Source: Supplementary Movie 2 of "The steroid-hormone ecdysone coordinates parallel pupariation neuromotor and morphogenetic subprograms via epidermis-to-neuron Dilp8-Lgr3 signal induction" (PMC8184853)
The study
The authors study how Drosophila melanogaster larvae form the puparium at the start of metamorphosis, and test what the relaxin-like peptide Dilp8, its neuronal receptor Lgr3 and the steroid hormone ecdysone do in the behaviour and body reshaping involved.

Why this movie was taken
It introduces the filming method. Third-instar larvae, whole and freely moving, are in a 3D-printed arena with six chambers (3 x 2, each about 10 x 12 mm), one larva per chamber, filmed under blue LEDs by a Raspberry Pi camera through a green filter. Body muscles express the calcium reporter GCaMP6f (green, brighter when muscle calcium rises during contraction). Lighting is uneven, so the brightness of a moving larva also depends on its position. The label reads "20190820-18C mhc>>GCamp 18A01>+", apparently the R18A01-GAL4 driver without a UAS transgene; the meaning of "18C" is unsure. Videos were recorded at 10 frames per second, but the playback speed and time span are not given. No scale bar.

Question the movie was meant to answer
Can locomotion, body shape and muscle calcium be followed in individual larvae in this arena, and how do they change over time?

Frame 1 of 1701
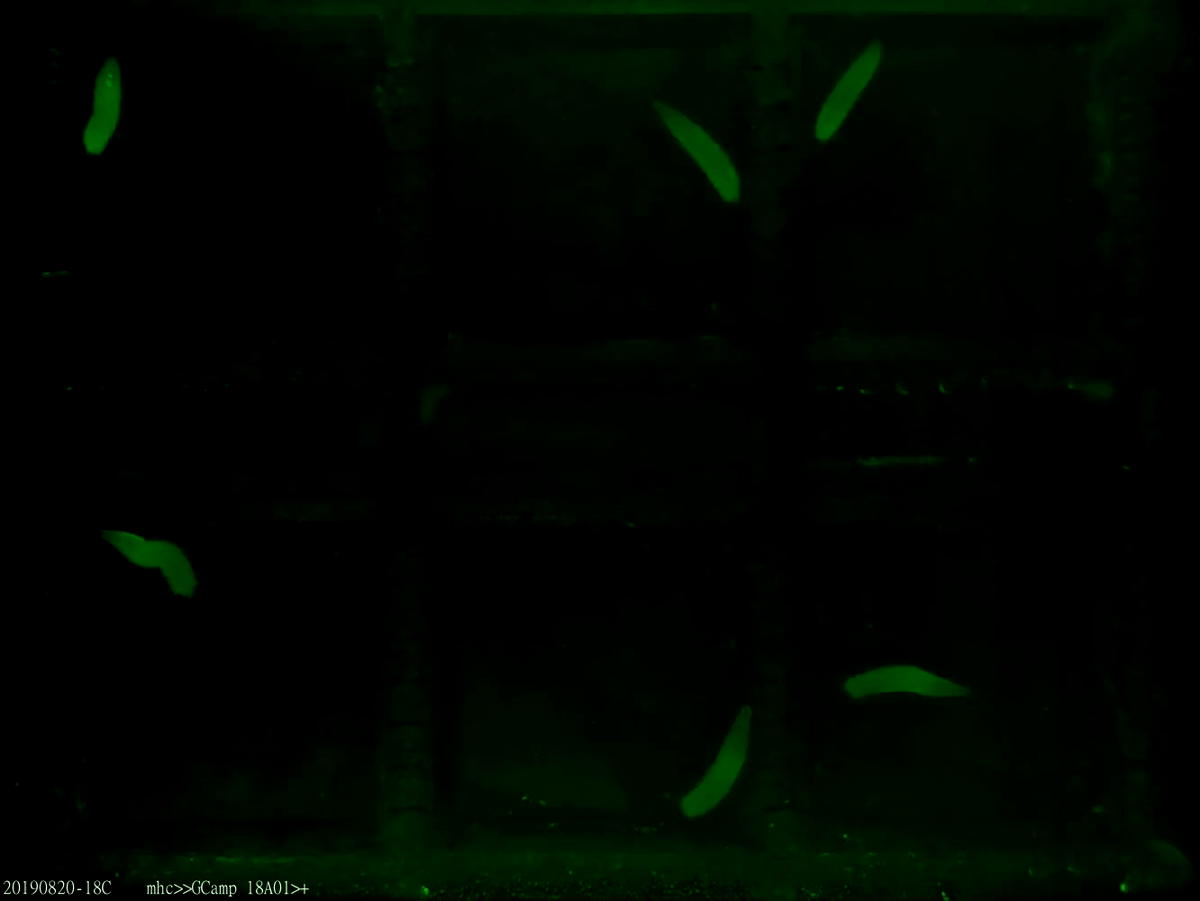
Each chamber holds one third-instar larva, a soft-bodied animal whose segmentally repeated body-wall muscles work against pressurised body fluid and an elastic cuticle. Motor neurons drive these muscles, and in crawling larvae waves of contraction pass from segment to segment; bending comes from asymmetric contraction of the two sides. Each contraction raises muscle calcium, which GCaMP6f reports.

At the end of this stage, a rise in ecdysone is known to end wandering and trigger pupariation: the larva shortens into a barrel, expels glue and hardens its cuticle into the puparium. The study asks how Dilp8, acting through Lgr3 in neurons, contributes to that programme. These animals apparently carry the driver alone, so they probably serve as controls.

All six still have larval form: long, slender and tapered toward one end, probably the head, with no barrel-shaped puparium. Several are curved and one is sharply kinked, showing a flexible body wall, though a single frame cannot show who is crawling. Muscle signal extends along each whole body without a distinct contraction band. Brightness differences between larvae may reflect the uneven light, so calcium changes must be judged within each animal over time.

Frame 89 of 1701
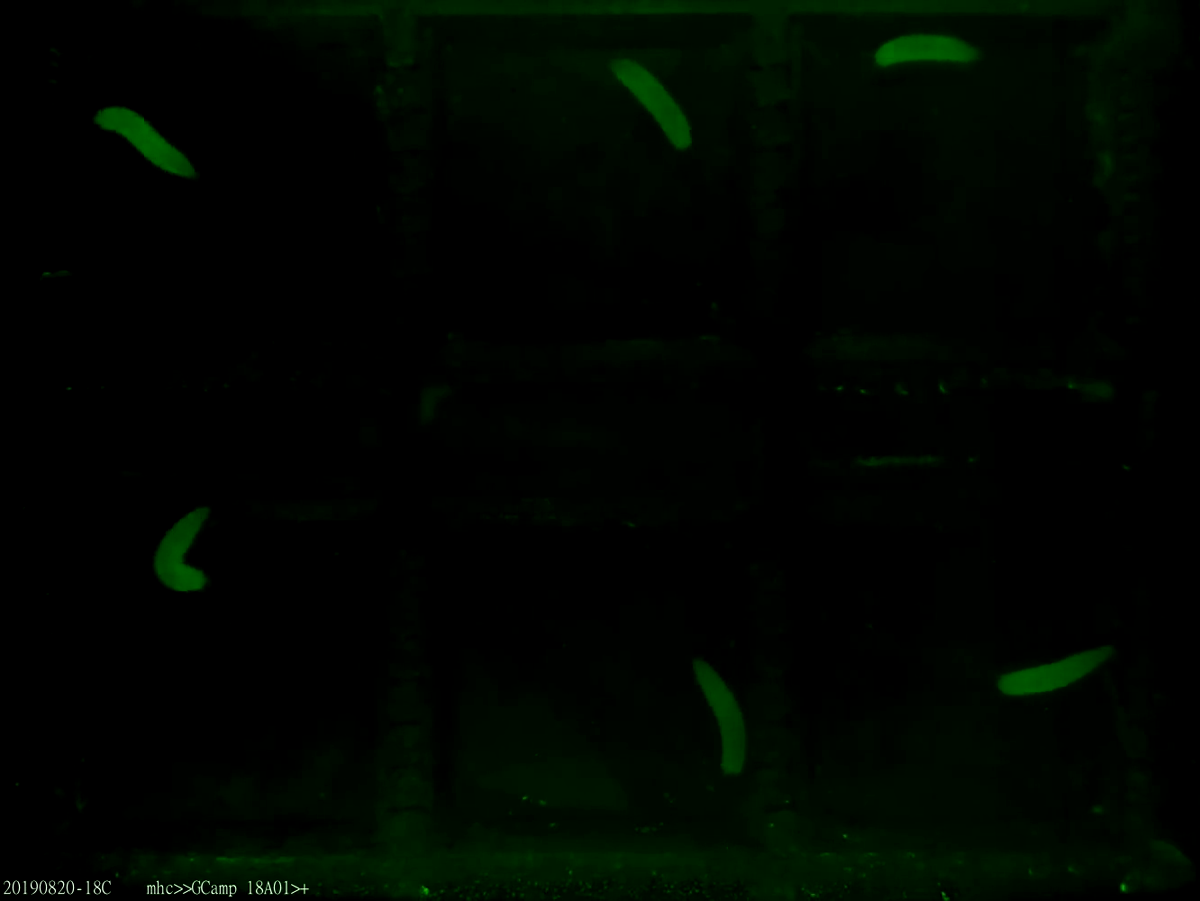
All six larvae are wandering, driven by rhythmic muscle contraction. In the lower-right chamber, the larva advances more than a body length with its tapered end leading, supporting that end as the head. GCaMP6f shows the drive directly: a brighter band runs from rear to head about once every 12 movie frames as the body shortens and re-stretches. That is forward peristalsis, which in other larvae also travels from tail to head (PMC3156121).

The upper-middle larva crawls to the chamber edge, then a band runs the other way, from front to rear, and its rear shifts back by nearly a fifth of a body length. This is a backward step, after which the head turns aside. The upper-left larva folds sharply, then its rear follows the new heading, while the upper-right one meets the edge and turns along it, probably guided by touch. The lower-left larva curls its front end back on itself with little net travel. Such bends presumably need stronger contraction on the inner side.

Shortening reverses each time, so this is locomotion, not puparium formation.

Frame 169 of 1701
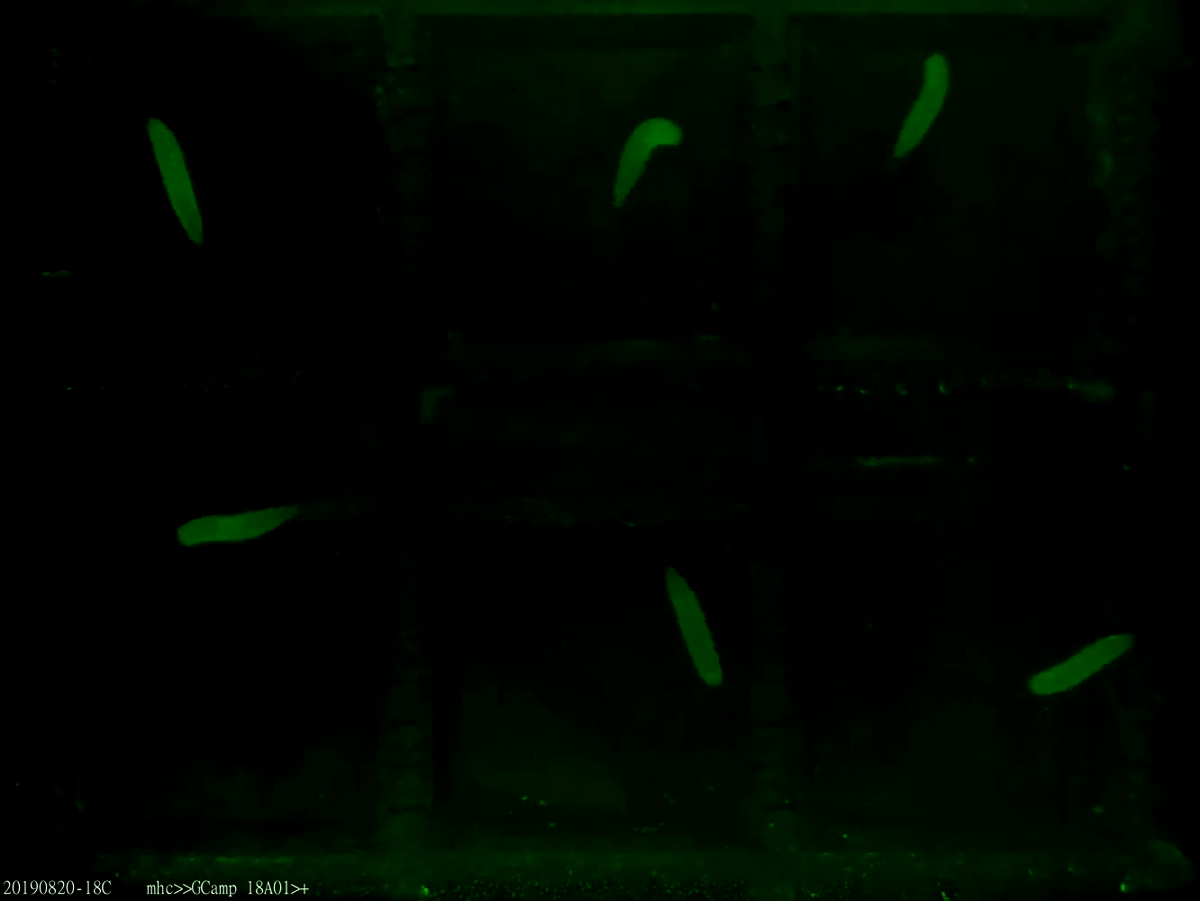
The larvae are still wandering, and several are now choosing new directions by moving the head first and letting the body follow. In the lower-right chamber, the larva sweeps its head to one side and then the other near the wall while its rear advances only slightly, before it straightens. This resembles the head casting known in Drosophila larvae, in which they sample alternatives before crawling on (PMC3156121).

The upper-middle larva first backs away from the edge again: its front shortens, a GCaMP6f band passes from front to rear, and the rear moves back by about a fifth of a body length. It then folds until its head points almost opposite to its former heading. The upper-right one leaves the edge by a similar turn, whereas the lower-left larva uncurls and draws its rear in line behind its head. The lower-middle larva simply crawls forward, by three-quarters of a body length, with bands running from rear to head.

The direction of the calcium band therefore matches the direction of travel. All bodies can still re-extend, so none shows lasting puparial shortening.

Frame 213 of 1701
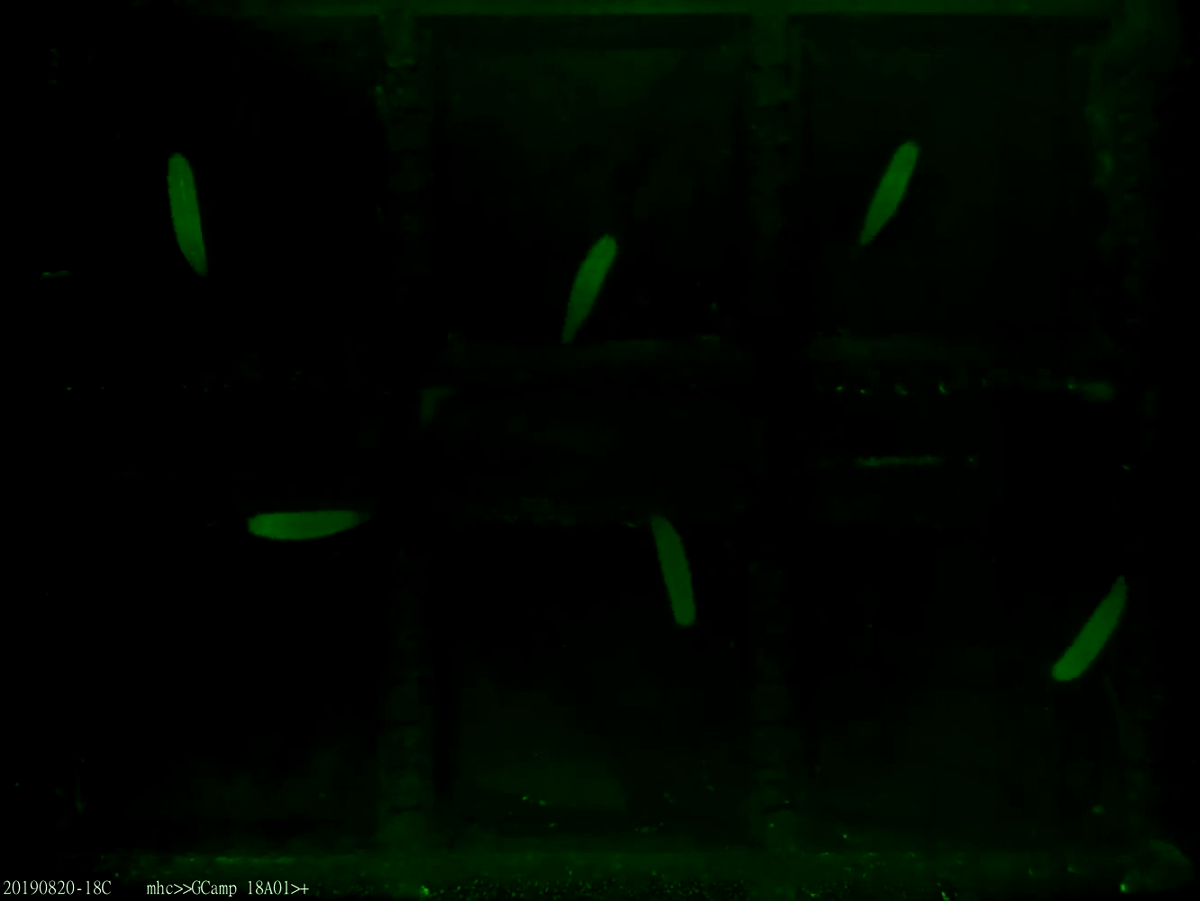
Steering gives way to straight crawling in most animals. The upper-middle larva comes out of its fold and runs about a body length along the heading its head had set, the rear retracing the bend before the trunk straightens. The upper-right and lower-left larvae also crawl forward, alternately shortening and stretching. GCaMP6f bands now travel from rear to head in all three, about every 10 frames in the upper-middle larva, every 12 in the upper-right one and every 18 in the lower-left one. Motor output has shifted from one-sided bending to repeated forward waves, whose rate differs between animals.

Contact with a boundary seems to change the behaviour: the lower-middle larva's head stops at the chamber edge while its rear draws up behind it, whereas the lower-right larva sharply bends its front end at the side wall, then aligns its trunk with that heading while its rear barely advances. The upper-left larva briefly shortens and bends, then re-extends.

The bands pass along nearly straight trunks, so folding cannot explain them. All six remain wandering larvae.

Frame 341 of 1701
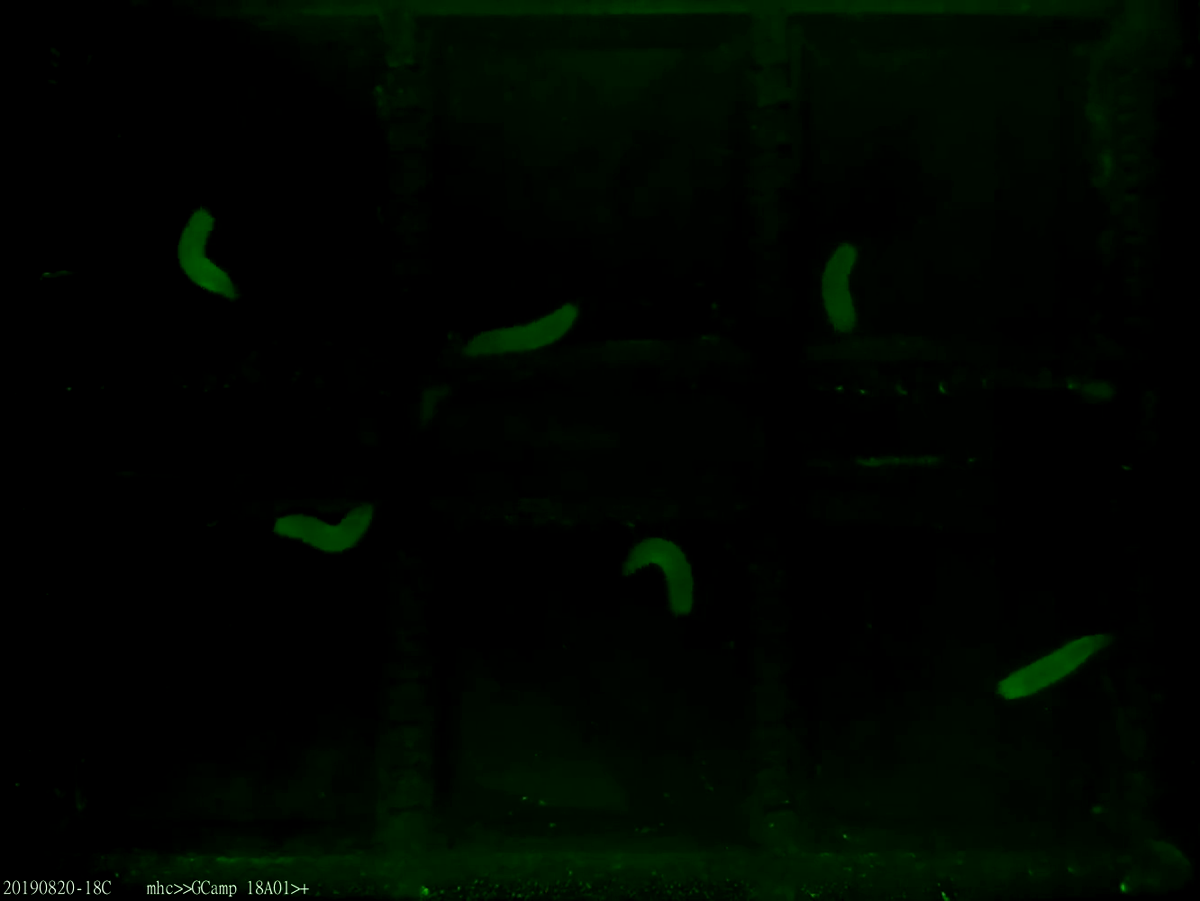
The straight runs do not last: the larvae return to steering, and contact with a boundary again seems to set the pattern. The upper-right larva first runs about a body length with a rear-to-head GCaMP6f band every 12 frames, then bends its front aside and shortens at the far edge. In the upper-middle chamber, the larva's head meets the edge and bends aside, and its trunk follows until it lies along the wall. The lower-middle larva, at its edge, bends and straightens repeatedly while its rear barely moves.

The upper-left and lower-left larvae swing their heads first one way and then the other in more open space, so turning does not need a wall; this fits casting. The lower-right larva folds, then backs away from the wall by about half a body length while three GCaMP6f bands travel from front to rear. Reversed waves thus drive this retreat; in other work backward crawling uses largely the same muscles in reverse order (PMC6572865).

In the lower-right larva's fold, GCaMP6f is about 20% brighter on the inner side. That fits one-sided contraction, though bunched muscle would look similar. Every shortening still reverses.

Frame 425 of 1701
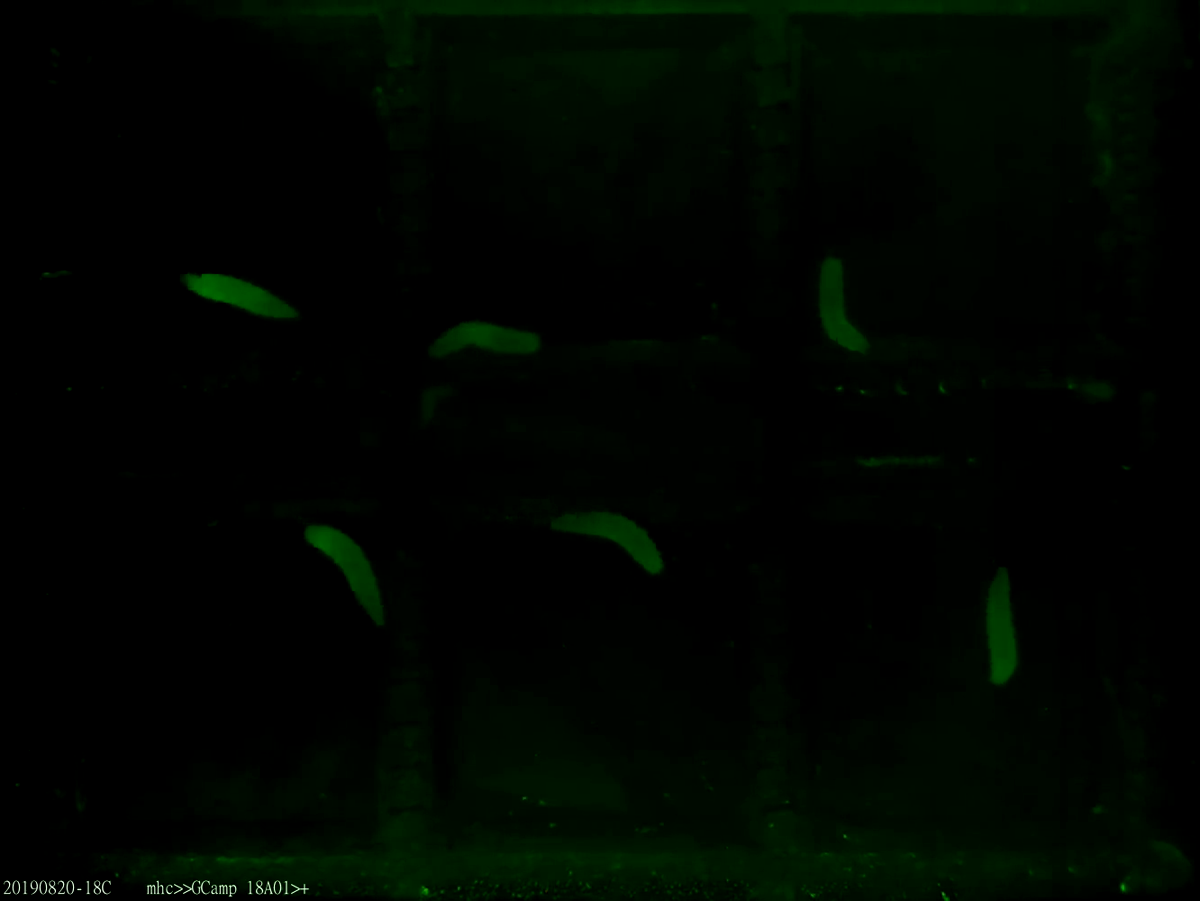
Wandering continues, and the lower-right larva now shows a clear switch from retreat to reorientation. Its front retracts from the wall, a GCaMP6f band passes from front to rear, and its rear moves backward by over a quarter of a body length while the trunk stays nearly straight. The head then folds sharply back, the trunk follows, and the larva stretches along a new heading. Motor circuits have passed from a reversed wave to one-sided bending, then forward drive.

At the chamber edges, the upper-right larva casts its head to one side and then the other over a nearly fixed rear, and the upper-middle larva does much the same while edging forward. The lower-middle larva unfolds back into its edge, then bends along it. The lower-left and upper-left larvae straighten out of turns and advance.

In the upper-left larva, GCaMP6f bands run from rear to head as it straightens and crawls, each accompanied by a forward step of the rear. Its trunk brightening therefore belongs to stride waves, not to posture alone. No larva shows lasting shortening.

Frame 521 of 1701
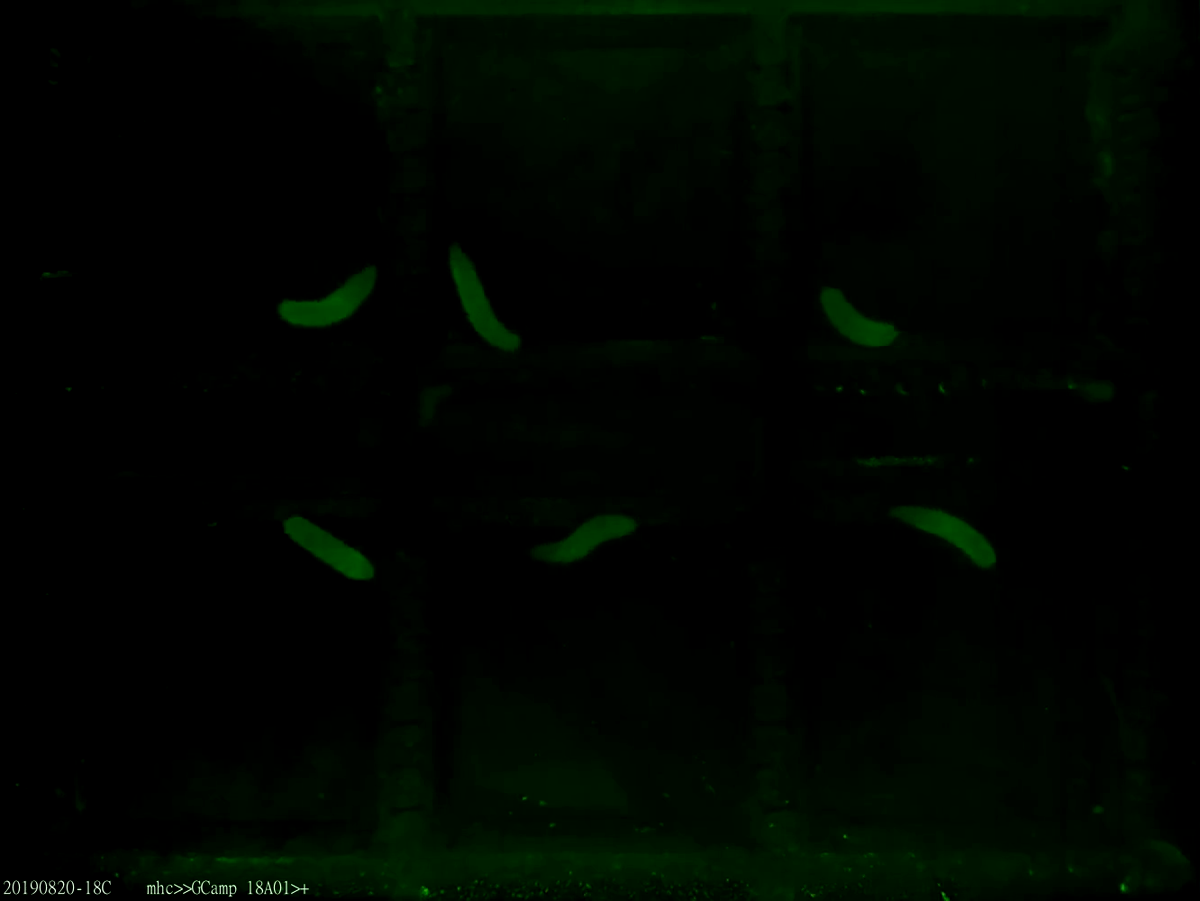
Two more larvae now back away before redirecting, so retreat looks like a repeated part of wandering. The lower-left larva draws its head back from beside the side wall, then its rear travels backward by over a third of a body length as the trunk straightens. Two GCaMP6f bands run from front to rear as it does so, so its muscles contract in reversed waves. The upper-middle larva straightens and sends one such band to its rear, which shifts back by about a sixth of a body length; it then folds its head sharply aside and stretches along the new heading.

The lower-right larva runs about one body length along its new heading, then curves its front along the chamber edge. The upper-left one runs nearly as far, with a rear-to-head band about every 15 frames, reaches the partition, bends sharply and partly reopens. Touch could trigger both turns, although the lower-middle larva also bends its head away from its edge, and the upper-right larva stretches along its edge and then shortens.

The upper-left larva's overall dimming coincides with its changed position, so it need not mean lower muscle calcium. None is forming a puparium.

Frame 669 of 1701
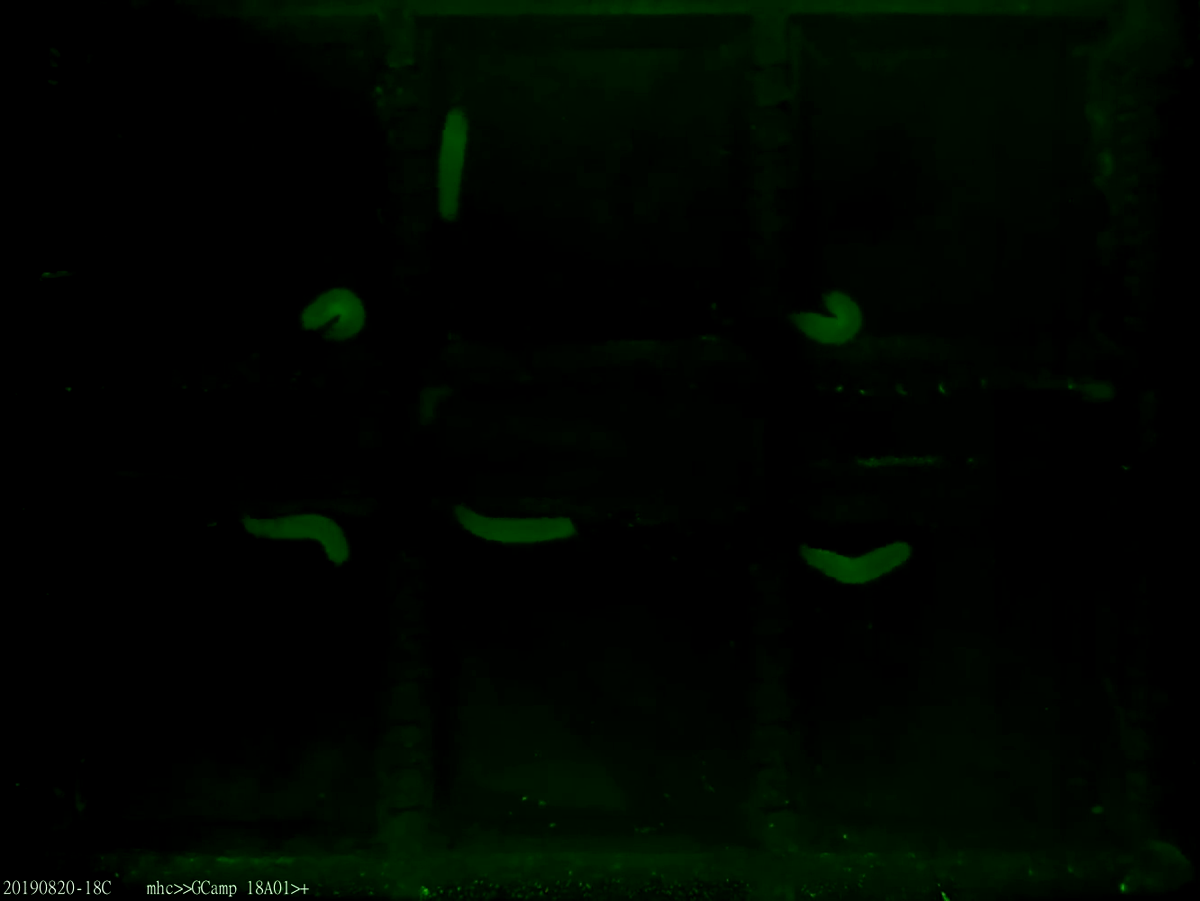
Wandering continues, with deep reversals of heading now occurring alongside forward runs. The upper-right larva stretches along its edge, shortens, then folds until its tapered front lies beside its rear. The upper-left larva swings its head from one side to the other at the partition and also folds tightly, though it briefly reopens midway. The lower-left larva goes further: its front curls in and holds the coil for about 80 frames, then slides out beside its own rear and leads away from the side wall. These folds probably need sustained one-sided contraction, with the pressurised body supporting re-extension.

Meanwhile the upper-middle larva crawls more than a body length alongside the partition, perhaps using touch to hold its course. The lower-middle larva leaves its edge, advances, then bends back to it, whereas the lower-right one turns off its edge, runs, takes a short backward step and bends its head, resembling casting.

GCaMP6f bands travel from rear to head in the runners but are absent during the held coil, so travelling waves stop while the fold is held. The two larvae still curled at the end need not be shortening for pupariation, since the lower-left larva re-extends from a similar fold.

